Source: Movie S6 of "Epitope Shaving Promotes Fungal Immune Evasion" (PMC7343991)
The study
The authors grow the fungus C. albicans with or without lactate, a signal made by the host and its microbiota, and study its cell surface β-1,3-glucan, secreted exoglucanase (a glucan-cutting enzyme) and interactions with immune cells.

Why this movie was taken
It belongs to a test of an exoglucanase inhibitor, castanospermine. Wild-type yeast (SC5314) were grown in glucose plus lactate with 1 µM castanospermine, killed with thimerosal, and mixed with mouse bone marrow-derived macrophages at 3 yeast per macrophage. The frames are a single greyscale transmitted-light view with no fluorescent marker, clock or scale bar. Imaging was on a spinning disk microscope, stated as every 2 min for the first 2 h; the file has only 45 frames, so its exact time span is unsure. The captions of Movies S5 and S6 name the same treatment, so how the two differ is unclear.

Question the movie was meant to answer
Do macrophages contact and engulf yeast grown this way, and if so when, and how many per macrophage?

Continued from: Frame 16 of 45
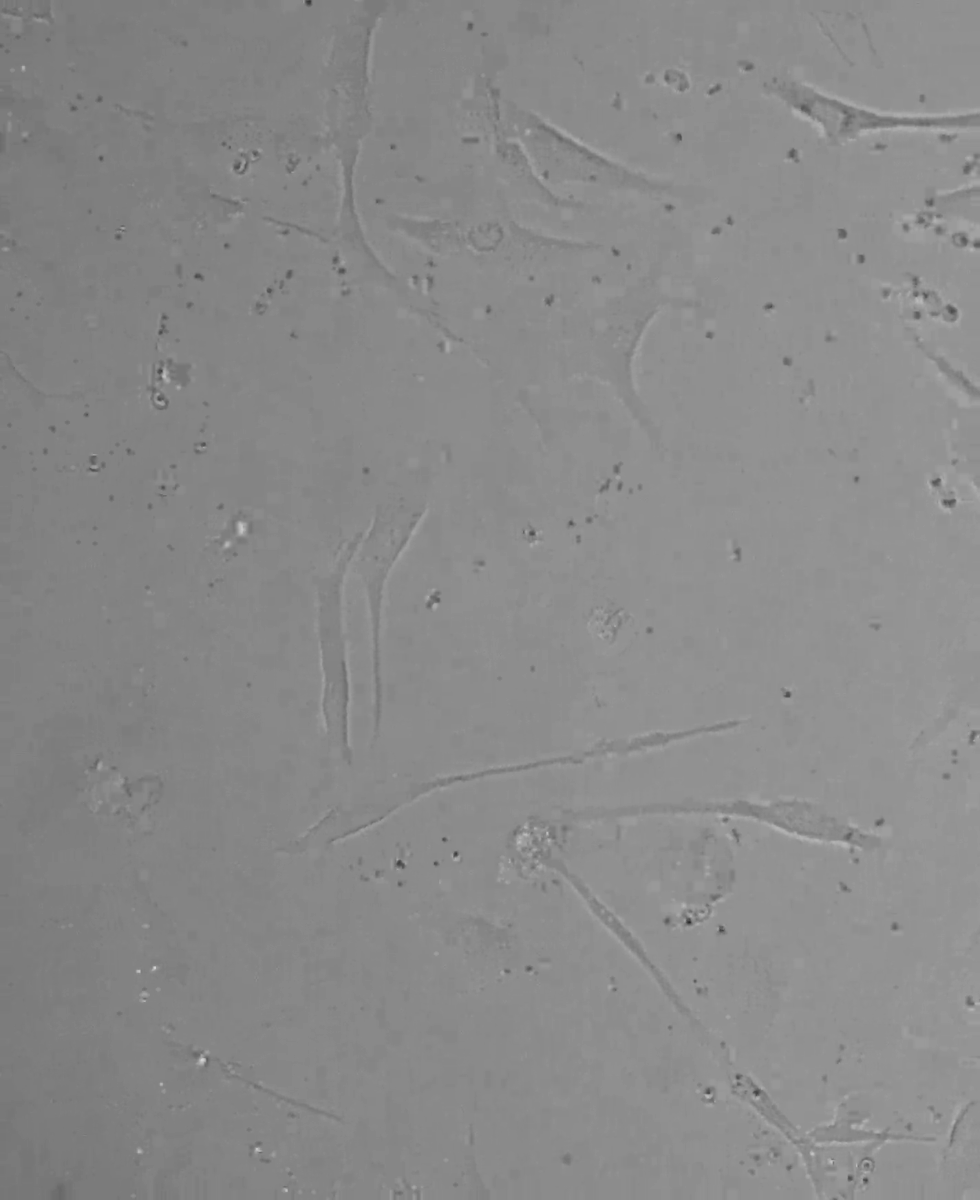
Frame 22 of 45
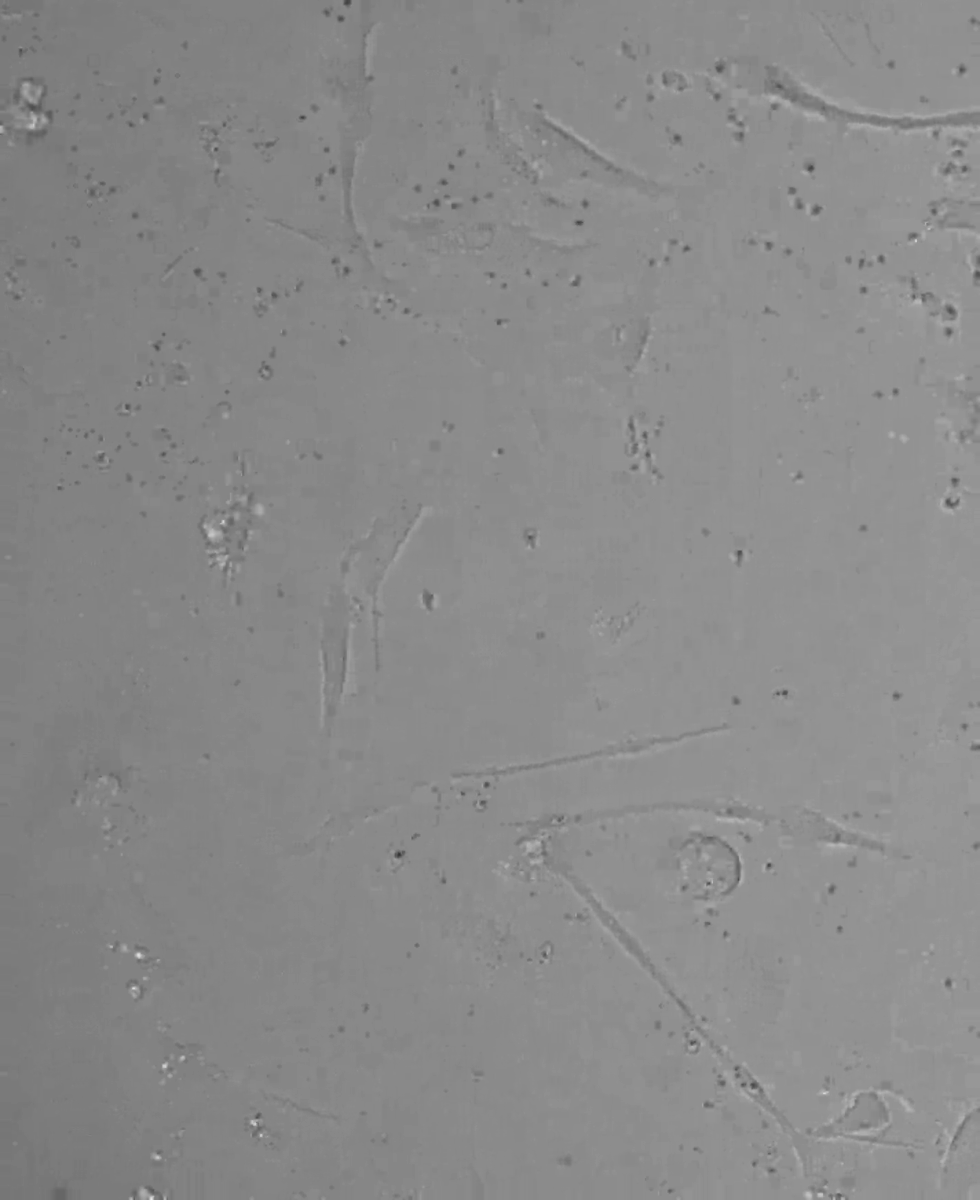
A second macrophage probably takes in yeast: the granular disc pushes its rim outward over the row of yeast that had rested against it. For one frame a dark, curved edge lies beyond several of them; then the edge draws back, leaving small bodies within the cell and other yeast outside. As the disc rounds into a sharply outlined cell, one such body is distinct. Rim advance followed by withdrawal fits phagocytosis or brief overlap, and low contrast through the middle of this interval keeps both open. The chain in the club-shaped swelling remains enclosed, which supports uptake there.

The macrophage with the arched edge quickly withdraws its lower tail, then narrows to a small wedge. Its yeast cluster shifts toward it at first, then stays in the tail's former path while a second group approaches in steps and merges into a column. A thin, unseen retraction fibre could be reeling them in, but drift and clumping also fit, and the column remains outside the visible cell.

Yeast or debris also build up around the granular body left by the ruffled macrophage, forming a rosette; a sticky surface alone could do this, so it does not show that the cell is alive. More yeast now crowd the upper field, probably by settling, raising the chance of contact.

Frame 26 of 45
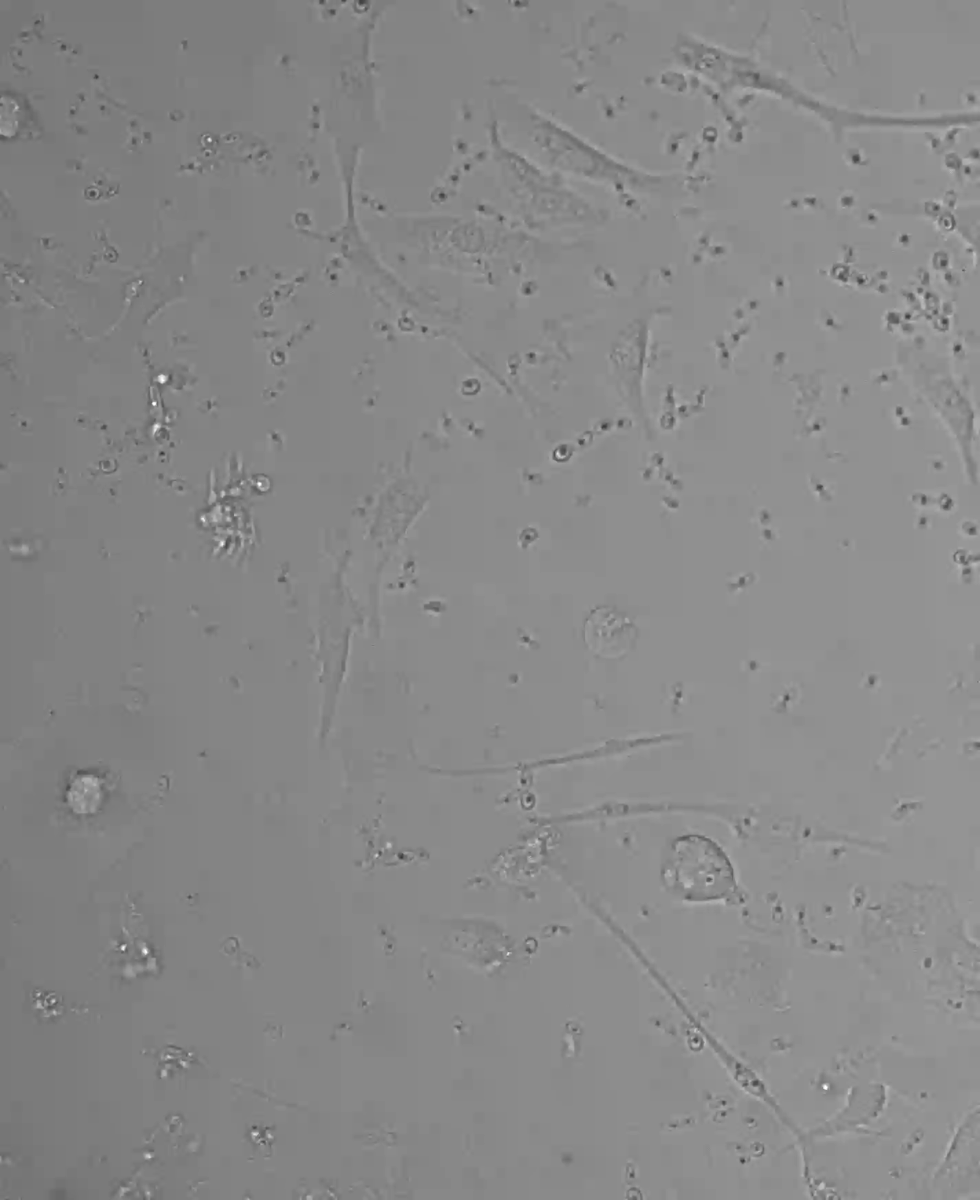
The macrophages are reaching back toward yeast, and one brings its tail into contact with several groups at once. The wedge-shaped macrophage extends its tail into the yeast column over about two frames. The column separates into one group beside the tail and one beneath it. A chain of yeast arrives and stays with one end at or close to the tail while its far end swings, suggesting tethering at that end, probably by surface receptors. No yeast is clearly enclosed there. Sharper focus now shows a broader, faint body around the wedge, so my earlier account of the cell shrinking probably mistook part of a flat cell for the whole.

The macrophage that took in the chain extends its broken process again until it meets the upper half, and the yeast sit in a spindle-shaped bulge along it. Its outline still passes on both sides of them, so uptake there is better supported. The sharply outlined round cell becomes pear-shaped and points toward yeast at its margin. One dark body inside keeps its place from frame to frame, more like ingested yeast than a passing one, though a vacuole is possible.

Another macrophage lengthens beside the growing yeast crowd at the field's edge, increasing chances of contact. The rosette changes its spikes from frame to frame, which could be live protrusions or shifting yeast chains.

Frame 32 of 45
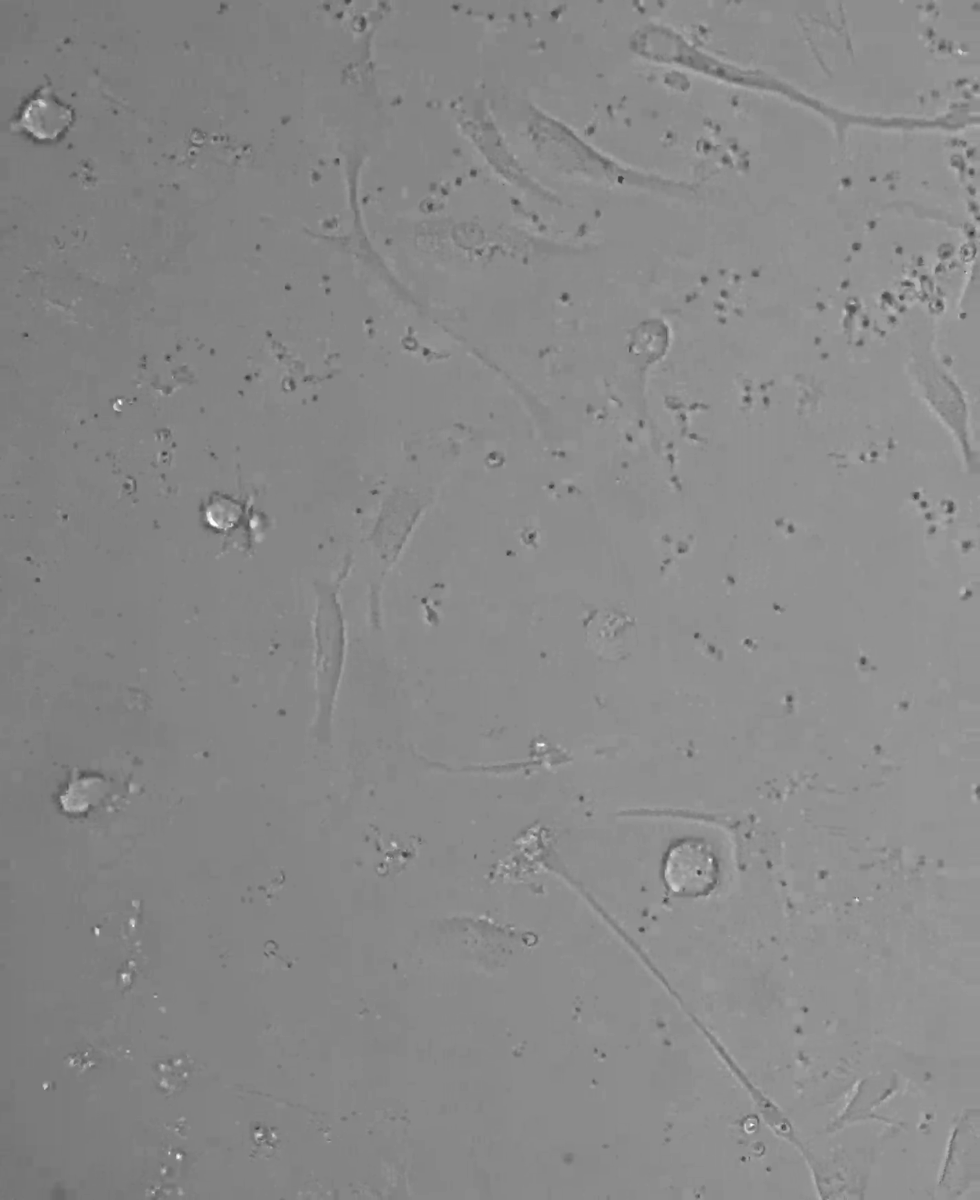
Macrophages carry probable cargo and change shape while looser yeast contacts come and go. The bulge holding the engulfed chain slides along its process toward the cell at the field's lower edge, about three to four widths of its large yeast over the last four frames. Its yeast stay inside and spread apart as it thins; such movement fits intracellular transport or flow toward the cell body.

The round macrophage throws out a broad process that covers bodies at its tip, then draws it back within one frame. Small dark bodies lie inside that side afterwards, possibly further captures, and its earlier internal body remains. The cell then rounds and shrinks, so its pear shape did not lead to lasting polarity.

The wedge-shaped cell draws up into a compact body, turns ragged and lobed, then rounds again while keeping its tail, probably through repeated cortical contraction. The yeast chain swings about the tail for several frames and is not seen in the last; it may have come away or tipped out of focus. Other yeast stay beside the tail, with a newly arrived string below them, none visibly enclosed.

The rosette loses most of its spikes and becomes a bright, round body. That favours cell protrusions over yeast chains, though rounding does not rule out dying. One of the paired spindle cells also rounds but soon re-elongates, showing that rounding here can be reversible.

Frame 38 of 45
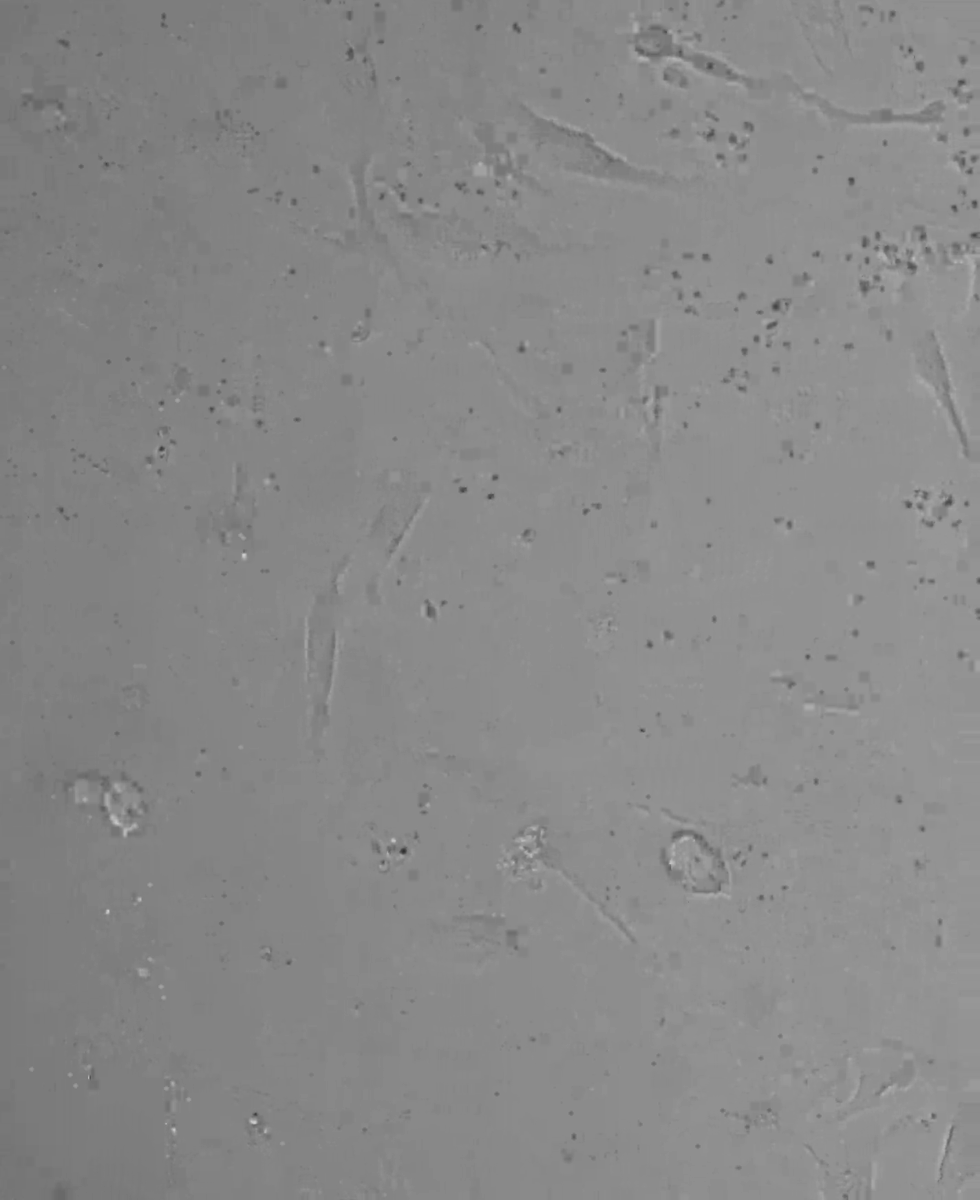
The macrophages are losing long processes while yeast contacts turn over, and the clearest engulfed cargo is lost from view. The bulge with the chain is still filled in the first frame. In the next, the process is thin and straight, with a large yeast beside it. The cargo may have been released, slipped from a wrapping that never sealed, or entered the granular cell below; in other work macrophages can expel Candida without bursting [PMC3430864]. That process also opens a gap, and the half joined to the granular mass shortens while the far half fades, probably through tension after an adhesion gave way.

At the upper paired spindle cells, two yeast at the margin are followed by about three dark, yeast-sized bodies within the cell's outline, before fading contrast hides them. This could be uptake or yeast lying on top.

The wedge-shaped cell collapses from its rounded form within one frame and becomes faint. A yeast chain like the one that swung there is again beside its tail, so its disappearance had not proved that the contact failed. Yeast beside the tail shift onto it, while the string below lengthens, then scatters.

The rosette's bright body stretches, then dims to a flat patch, from respreading or collapse. Late on, one bright round macrophage gains an adjoining second body: a large bleb, fragmentation, division or an arriving cell are all possible.

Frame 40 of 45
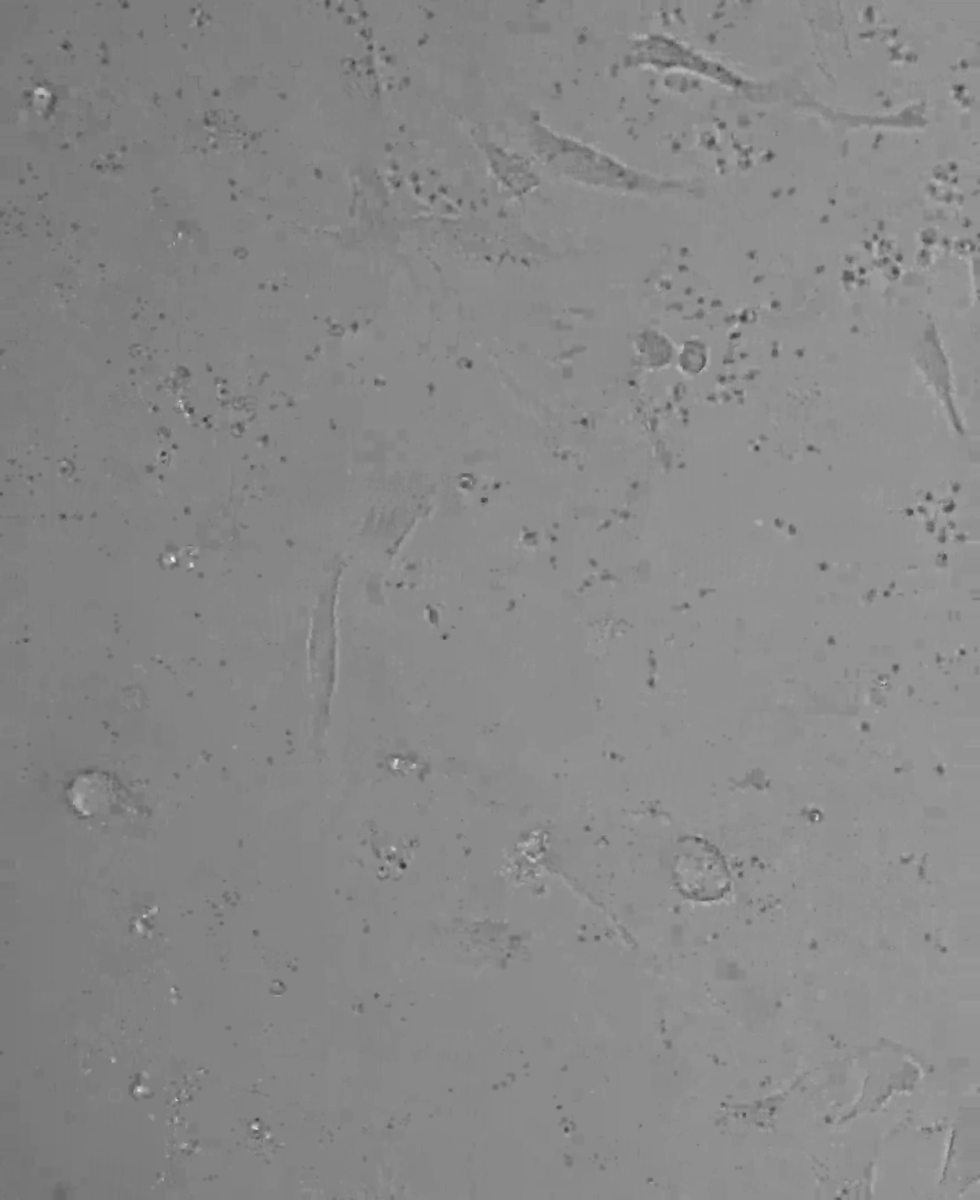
The macrophages keep changing shape by contracting and respreading, and one may have divided. Where a faint, narrow cell stood among yeast, probably the wedge-shaped macrophage, two smooth, round bodies now sit side by side, both far larger than yeast. Given that cell's earlier rounding, they could be daughters after cytokinesis; fragmentation, two large blebs or arriving cells are also possible. Detail sharpens across the field in this frame, so they may have formed earlier, and my earlier "collapse" could have been partly lost contrast.

With detail restored, the upper spindle cell again shows two or three dark, yeast-sized bodies within its outline. Their return in much the same part of the cell makes chance overlap less likely and uptake more so, though they could still lie on its surface.

In the bright round macrophage with a second body, the partner fades and one brighter body remains, with ragged material beside it. A bleb being drawn back, or a fragment breaking down, fits better than division. The rounded end of the other long, tapering macrophage in the upper field becomes pointed again, consistent with reversible contraction. Yeast crowd beside the two new bodies and remain next to the round, granular macrophage without visible enclosure.

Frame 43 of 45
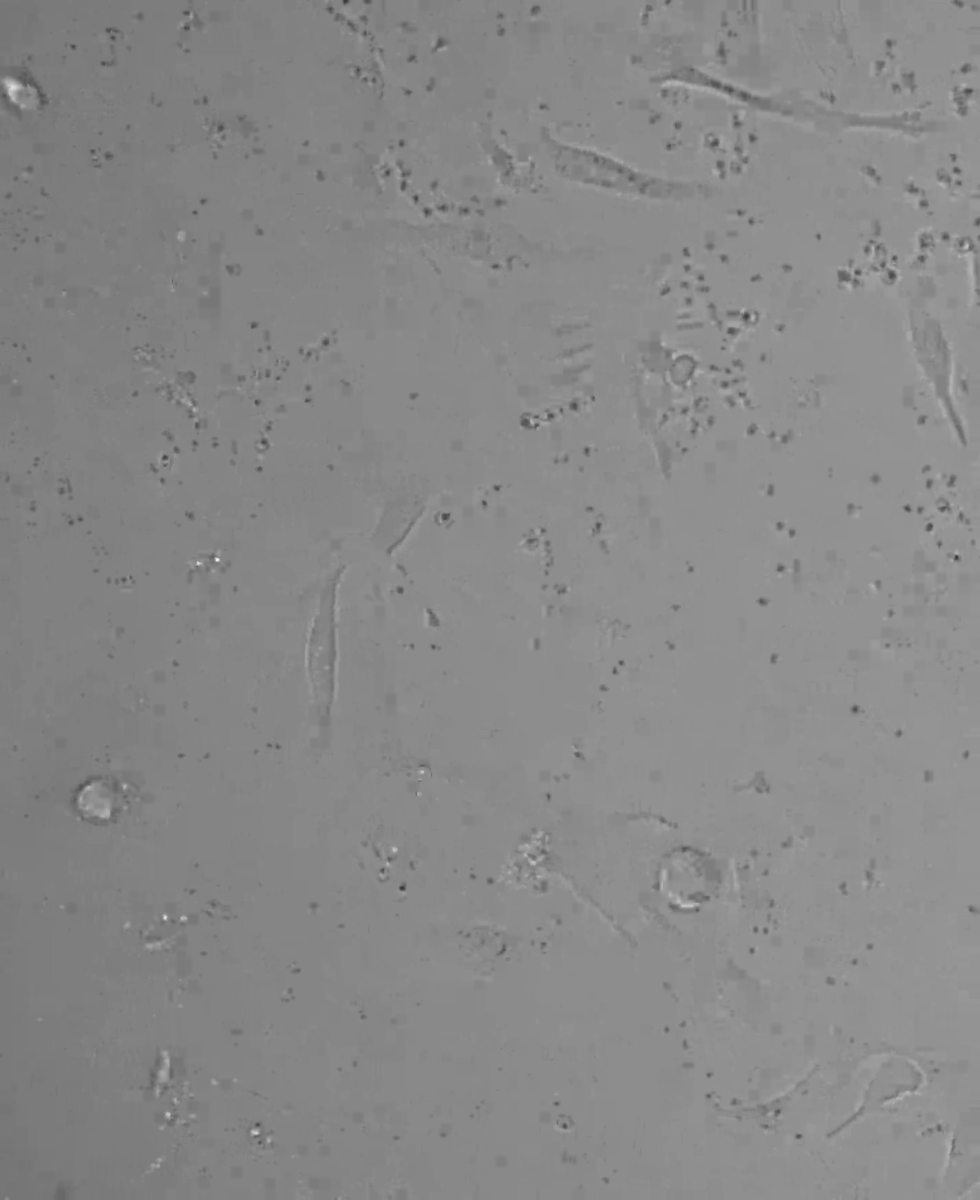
The upper spindle-shaped macrophage now carries the strongest late evidence of uptake: at least four dark, yeast-sized bodies lie in a row within its outline, up from two or three, and stay there from frame to frame while free yeast change places. They probably were taken in one after another, although none was seen entering and some could be on top.

The macrophage among the yeast is respreading, and its two round bodies look more like parts of one cell than separating daughters. They move together and overlap; the one with the fainter outline turns ragged and blends into a wedge-shaped body that now runs into the tail, while the other stays sharply outlined on top. This fits large blebs or lobes being drawn back as the cortex re-forms, so my earlier suggestion of division is weaker, though daughters respreading or an overlying cell remain possible. Yeast lie beside the tail and body, but none there is clearly enclosed.

The round, granular macrophage turns smooth and bright within one frame, then ragged, then round again, probably through repeated cortical contraction. Its internal bodies are no longer distinct through these changes, so what became of its earlier, steady one cannot be told. The long macrophage above it thins as its broad end draws in.

